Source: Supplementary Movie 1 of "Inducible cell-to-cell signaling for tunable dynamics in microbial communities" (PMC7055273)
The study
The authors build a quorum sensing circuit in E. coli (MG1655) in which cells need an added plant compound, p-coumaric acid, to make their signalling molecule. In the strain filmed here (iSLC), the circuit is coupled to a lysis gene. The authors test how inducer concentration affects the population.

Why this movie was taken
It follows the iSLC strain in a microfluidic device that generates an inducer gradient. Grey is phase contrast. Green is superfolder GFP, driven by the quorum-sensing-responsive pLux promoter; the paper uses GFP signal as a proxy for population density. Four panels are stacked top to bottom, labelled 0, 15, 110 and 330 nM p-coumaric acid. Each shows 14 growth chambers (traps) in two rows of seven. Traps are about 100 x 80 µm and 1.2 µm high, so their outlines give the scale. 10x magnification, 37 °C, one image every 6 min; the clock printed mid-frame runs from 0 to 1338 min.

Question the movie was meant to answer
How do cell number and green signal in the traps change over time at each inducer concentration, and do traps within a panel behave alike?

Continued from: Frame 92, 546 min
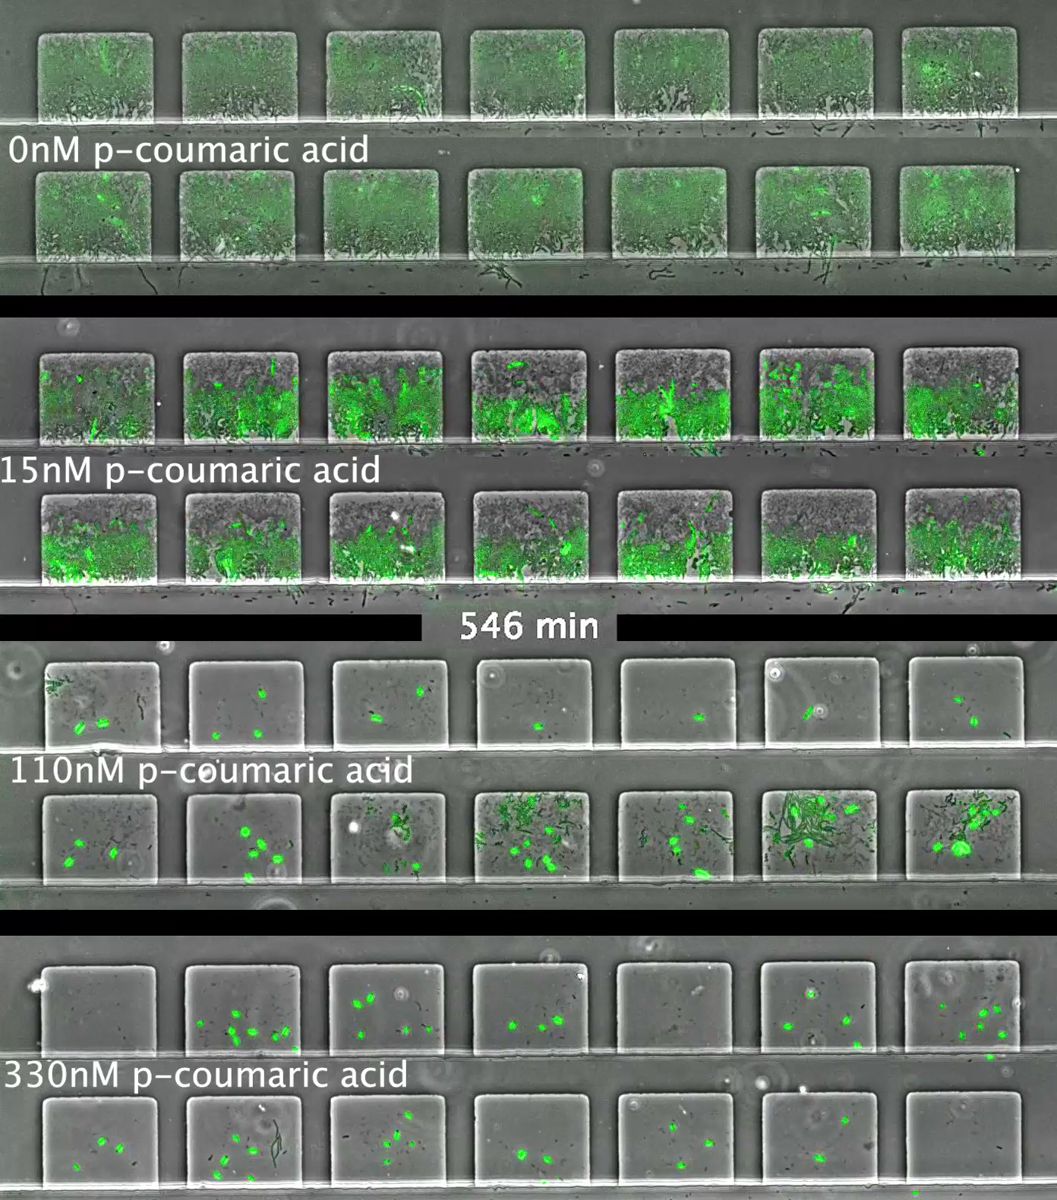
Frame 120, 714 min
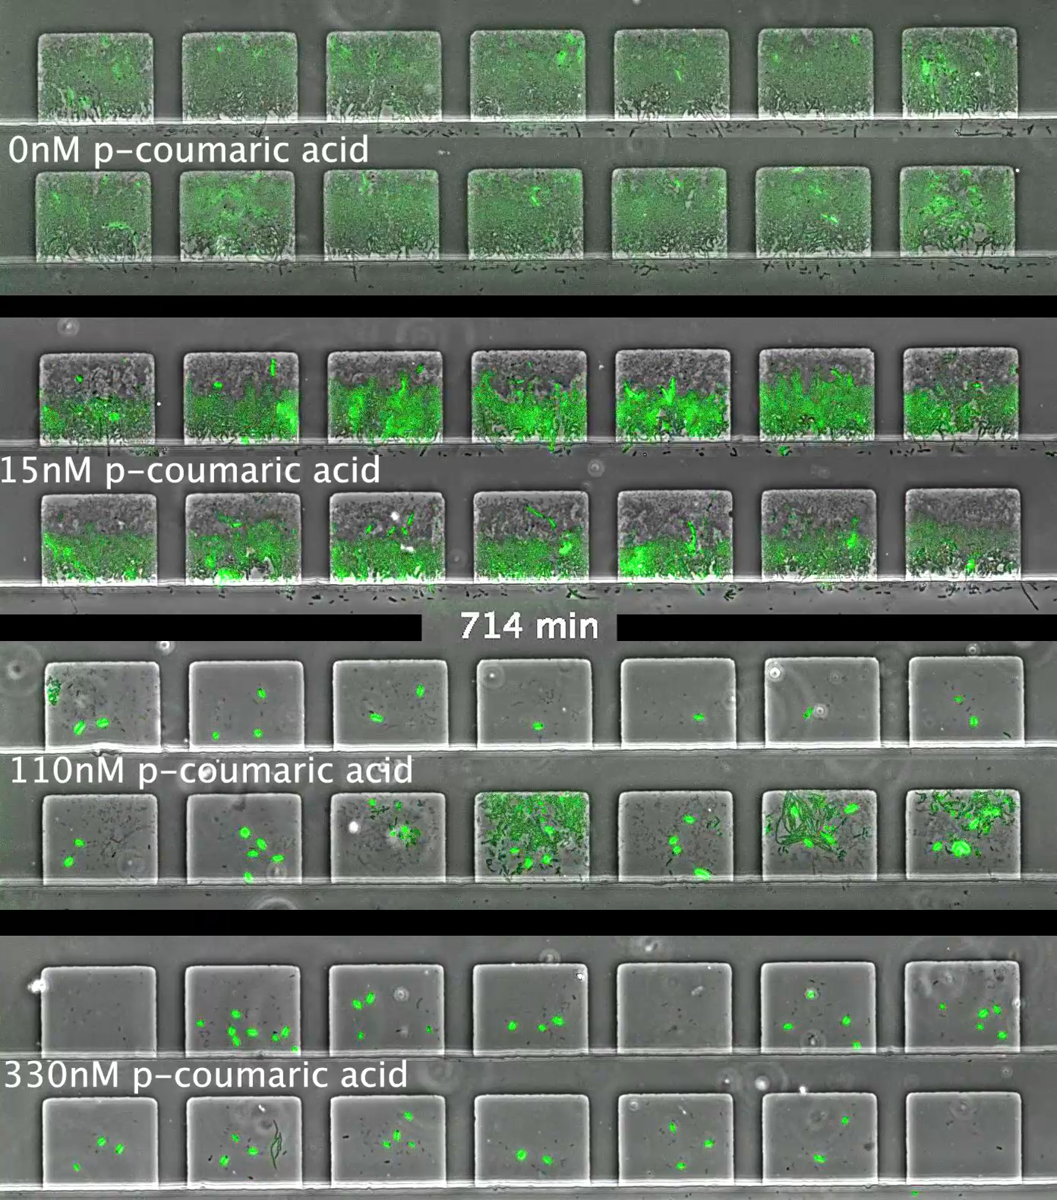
At 110 nM, a few surviving cells have rebuilt a crowd: the deep cluster in the fourth lower trap first thickens, then accelerates to fill most of the trap by 714 min, passing around rounded bright bodies that stay put. Those bodies are therefore bystanders, and the dimmer rods are the living lineage. This population is now far denser than most that lysed early at this dose, so the survivors may tolerate the circuit better, perhaps through mutation or altered expression; delayed killing remains possible. The seventh cluster also expands, while filaments in the sixth stay tangled. In the first upper trap, a small cluster of living cells hangs on against the deep side wall and brightens.

At 15 nM, the sixth upper population continues its collapse until about 590 min, then regrows dim and brightens by 714 min. Its deepest collapses, near 378 and 590 min, are about 210 min apart. The third upper band retreats and rebounds on different timing.

The 330 nM bodies barely change; uninduced traps stay full and dim.

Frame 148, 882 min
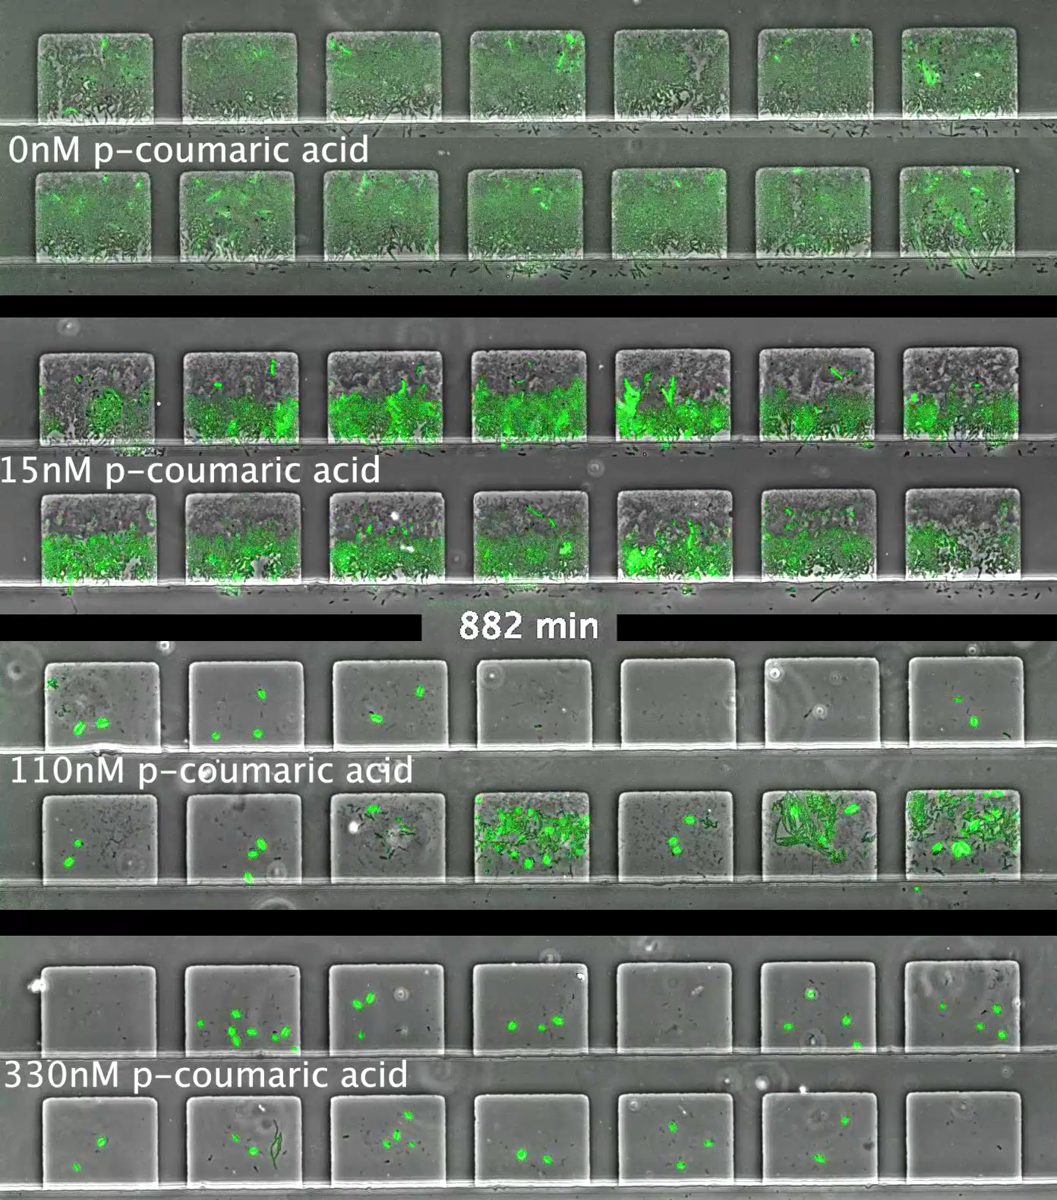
At 110 nM, the rebuilt population in the fourth lower trap has crossed into lysis, so its survivors had not fully escaped the circuit as I suggested. The crowd stays near its fullest until about 740 min, then gaps open in its deep half from about 750. By 882 its deep end holds mostly ghosts, with sfGFP-bright clumps and rods nearer the channel. It reached a higher density than most populations that died early at this dose, so partial tolerance, or slower build-up from few founders, remains possible. The sixth lower tangle of filaments thickens but scarcely spreads. In the upper row, a bright body in the sixth trap loses its sfGFP within about half an hour, near 780 to 800 min, leaving a dark rod, so arrested bodies can still leak or burst late. The first trap's small living cluster breaks up after 714 min and re-forms, still against the deep side wall.

At 15 nM, the sixth upper band breaks up from 768 min, is thinnest near 816 and partly rebuilds by 882. That is about 230 min after its previous low, close to the interval before. The sixth lower population spreads inward, then fragments.

The 330 nM traps show no recovery. Uninduced traps stay mostly full, though the fifth upper loosens.

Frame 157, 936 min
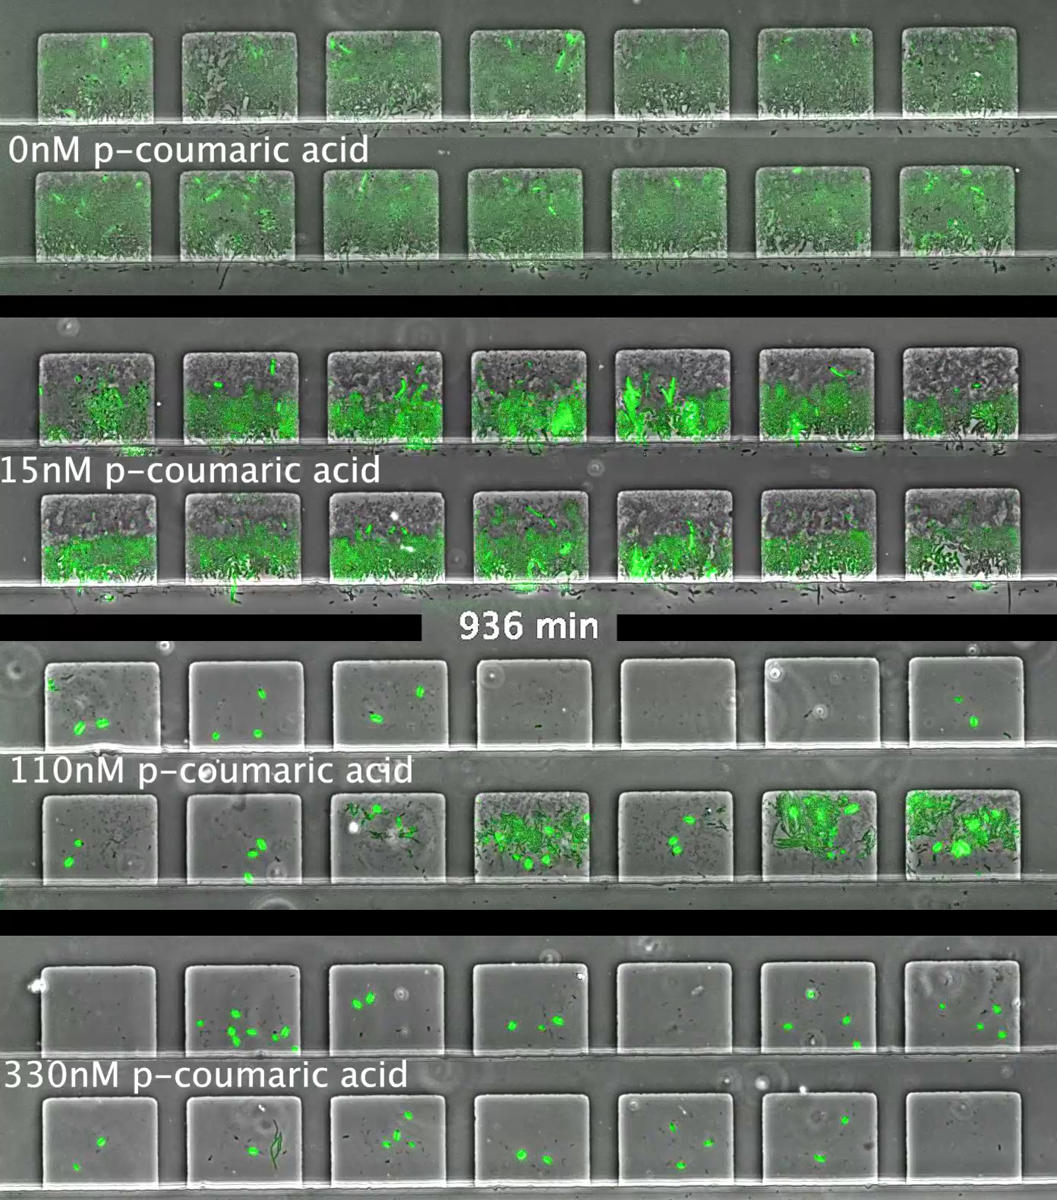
At 110 nM, survivors are rebuilding in traps that looked stalled. The sixth lower population, which I described as scarcely spreading, now widens through its deep half and brightens, so its filamentous cells are alive and growing, with pLux probably rising as signal collects around them. The seventh's deep cluster also becomes denser and brighter. In the fourth, the deepest zone stays cleared, but dimmer rods persist in a band between the ghosts and the channel, suggesting the collapse spared enough cells for another round.

At 15 nM, the sixth upper band thickens and brightens again after its low near 816 min, while the seventh upper and lower populations remain thin and the fifth upper opens gaps, so neighbours stay out of phase.

The 330 nM traps show only loss: one bright body in the second lower trap loses its sfGFP and leaves a dark speck. Without inducer, the fifth upper population refills its gaps while the second opens new ones toward its deep end; cell rearrangement could explain both, though leaky lysis is not excluded.

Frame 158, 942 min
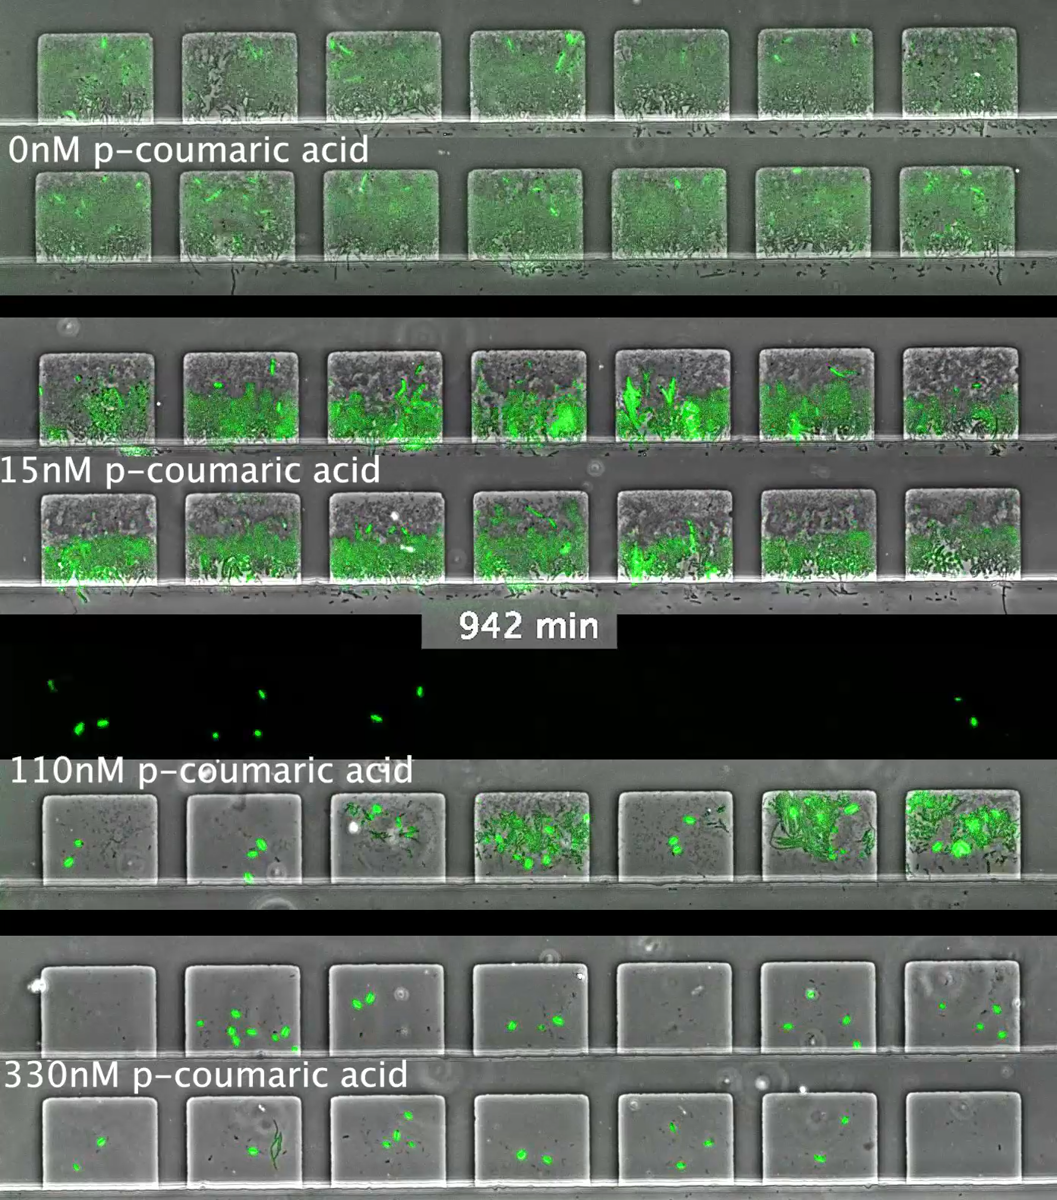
Six minutes is short for this circuit, and no whole population changes state. The upper 110 nM row loses its phase contrast in this frame, a dropped image rather than mass lysis, since its sfGFP bodies stay in the same places.

Seen by fluorescence alone, most of these bodies are compact ovals or short rods with defined edges. E-type lysis expels the cytoplasm and leaves an empty but intact envelope [PMC5029484], so if that gene is used here, bodies that keep their sfGFP have not yet lysed; they are better read as arrested, or dead but unburst. One exception is the signal against the deep side wall of the first trap, which is now much fainter than its neighbours. No sfGFP is detectable in the fourth to sixth traps, so the small dark specks and one dark rod there are probably emptied cells, debris or non-expressing cells.

At 15 nM, the bright channel-side bands hold against the cleared deep zones. A filament trailing from the second lower trap disappears and another protrudes from the first, consistent with outward pushing and washout. The lower 110 nM clusters, the 330 nM bodies and the uninduced populations are essentially unchanged.

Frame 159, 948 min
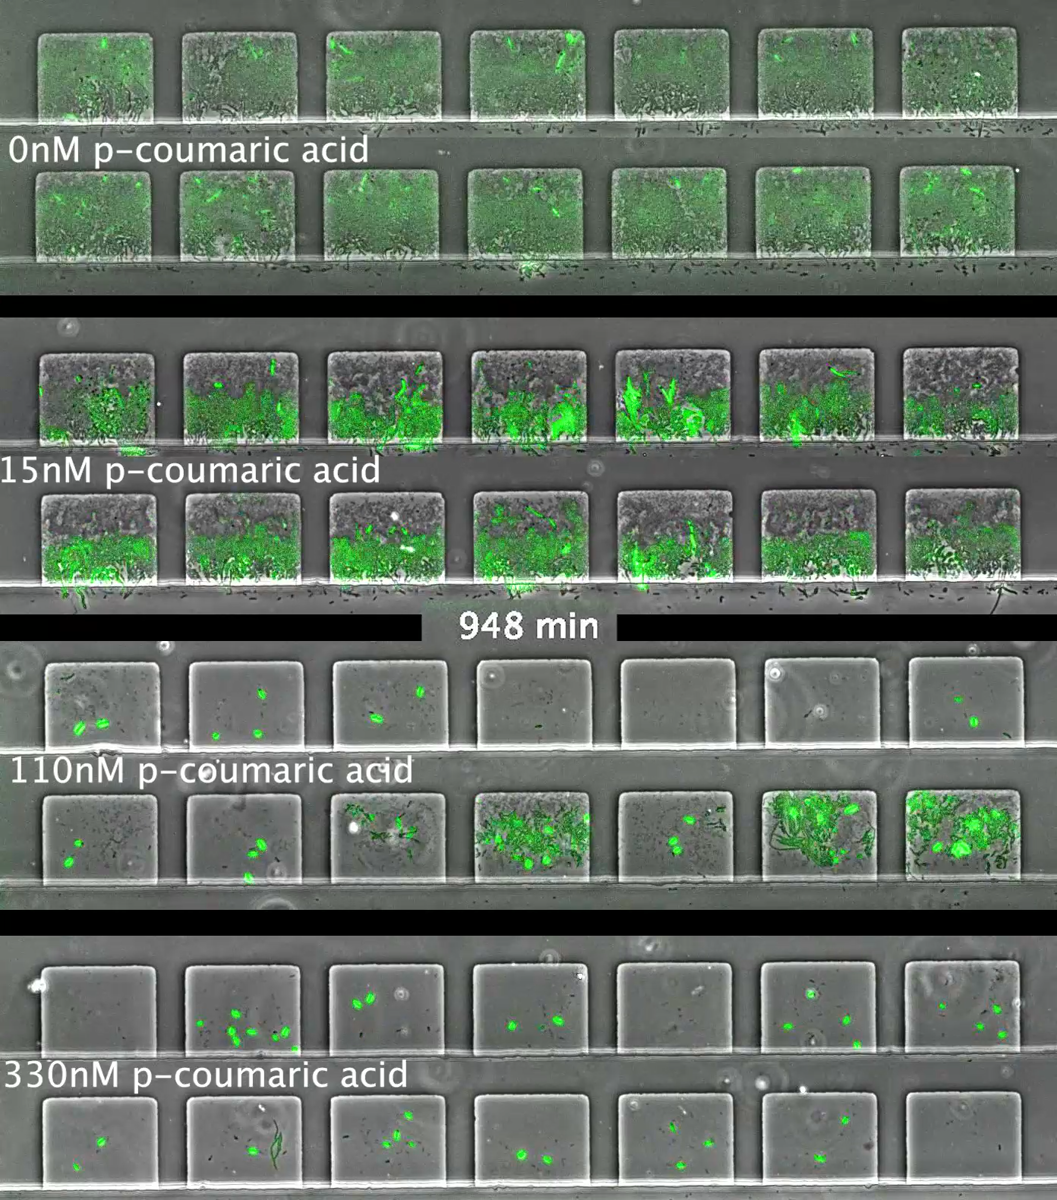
No whole population crosses a new threshold in these six minutes, which is less than one division time for most cells. With phase contrast restored, most of the upper 110 nM row's sfGFP-bright bodies sit in the same places, still compact and unburst. The exception is the group against the deep side wall of the first trap: its sfGFP, already fading a frame earlier, is now almost gone, which fits cells bursting or leaking there. Another faint sfGFP signal in that trap coincides with a thin dark rod, so a dim, possibly living cell remains. The fourth to sixth traps still hold only scattered specks.

Without inducer, the gaps in the second upper population partly close within this single interval, mostly on the channel side. That is too fast for regrowth alone and favours packed cells sliding into free space, weakening the leaky-lysis reading for those gaps. Filaments trailing from the lower row into the channel disappear, consistent with washout.

The 15 nM bands, the lower 110 nM clusters and the 330 nM bodies are essentially unchanged.

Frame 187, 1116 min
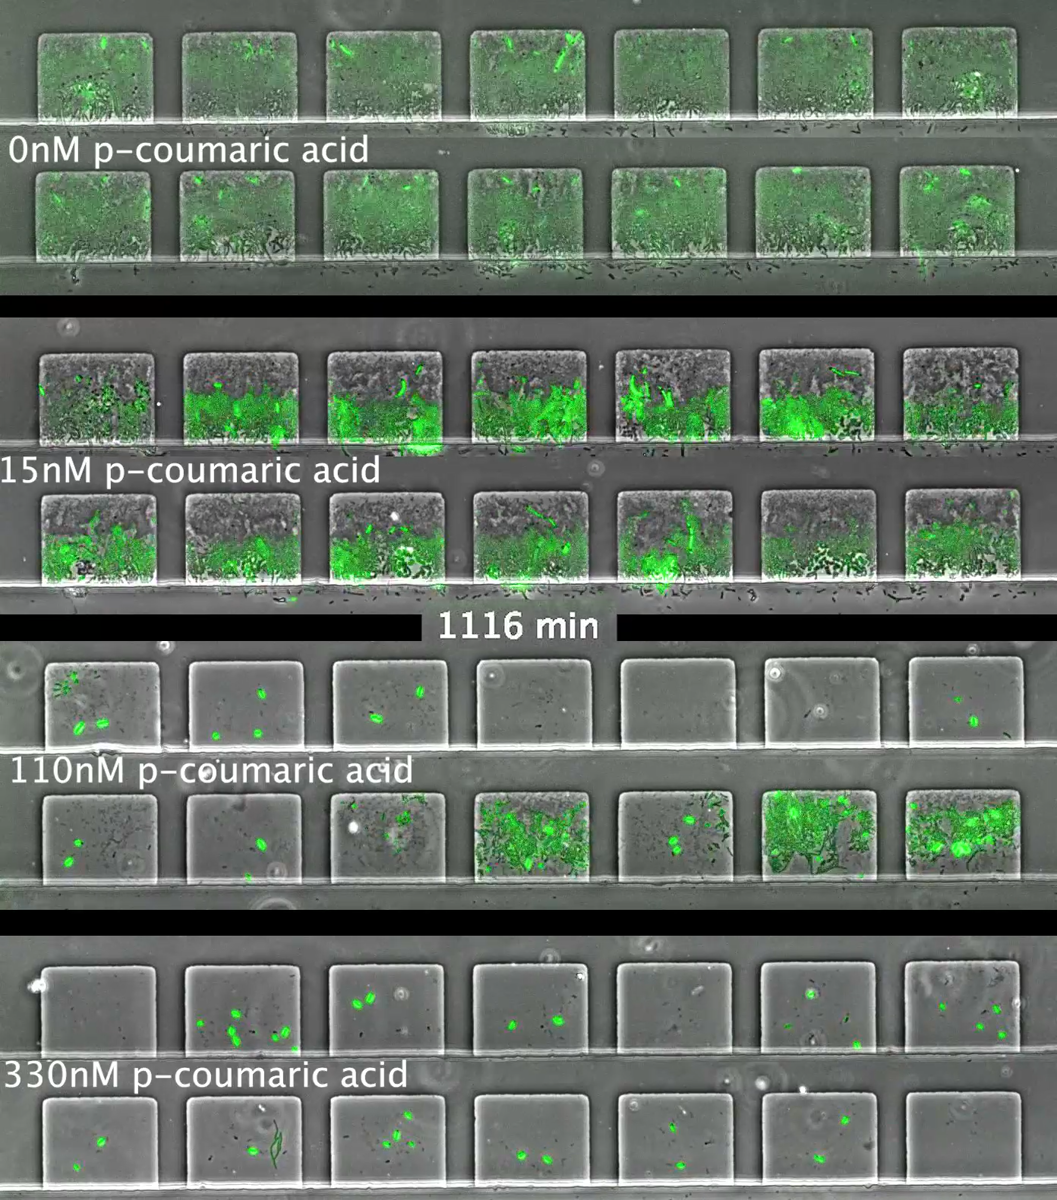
At 110 nM, rare survivors keep populations going. In the first upper trap, the dim rod I flagged as possibly alive has divided into a small deep-corner cluster, recognisable by about 1020 min, whose cells turn sfGFP-bright by 1116. Living cells have clung to this trap's deep side since the early collapse, so this is another local round of growth. Rods in the fifth lower trap also multiply, and the sixth lower tangle spreads to fill most of its trap. The third instead loses its central filaments and keeps only small groups. In the seventh, ghost-like remnants line the deep edge behind bright clumps, so rebuilt density has probably triggered lysis again.

At 15 nM, the sixth lower band opens from about 1032 min, is most broken near 1095 and begins refilling as dim cells. The sixth upper instead advances until about 1002, then retreats to a brighter band, so these two remain out of phase.

The 330 nM populations do not recover, and several bright bodies fade or vanish. Uninduced traps stay full, with local brighter patches that could be thicker packing or leaky pLux activity.

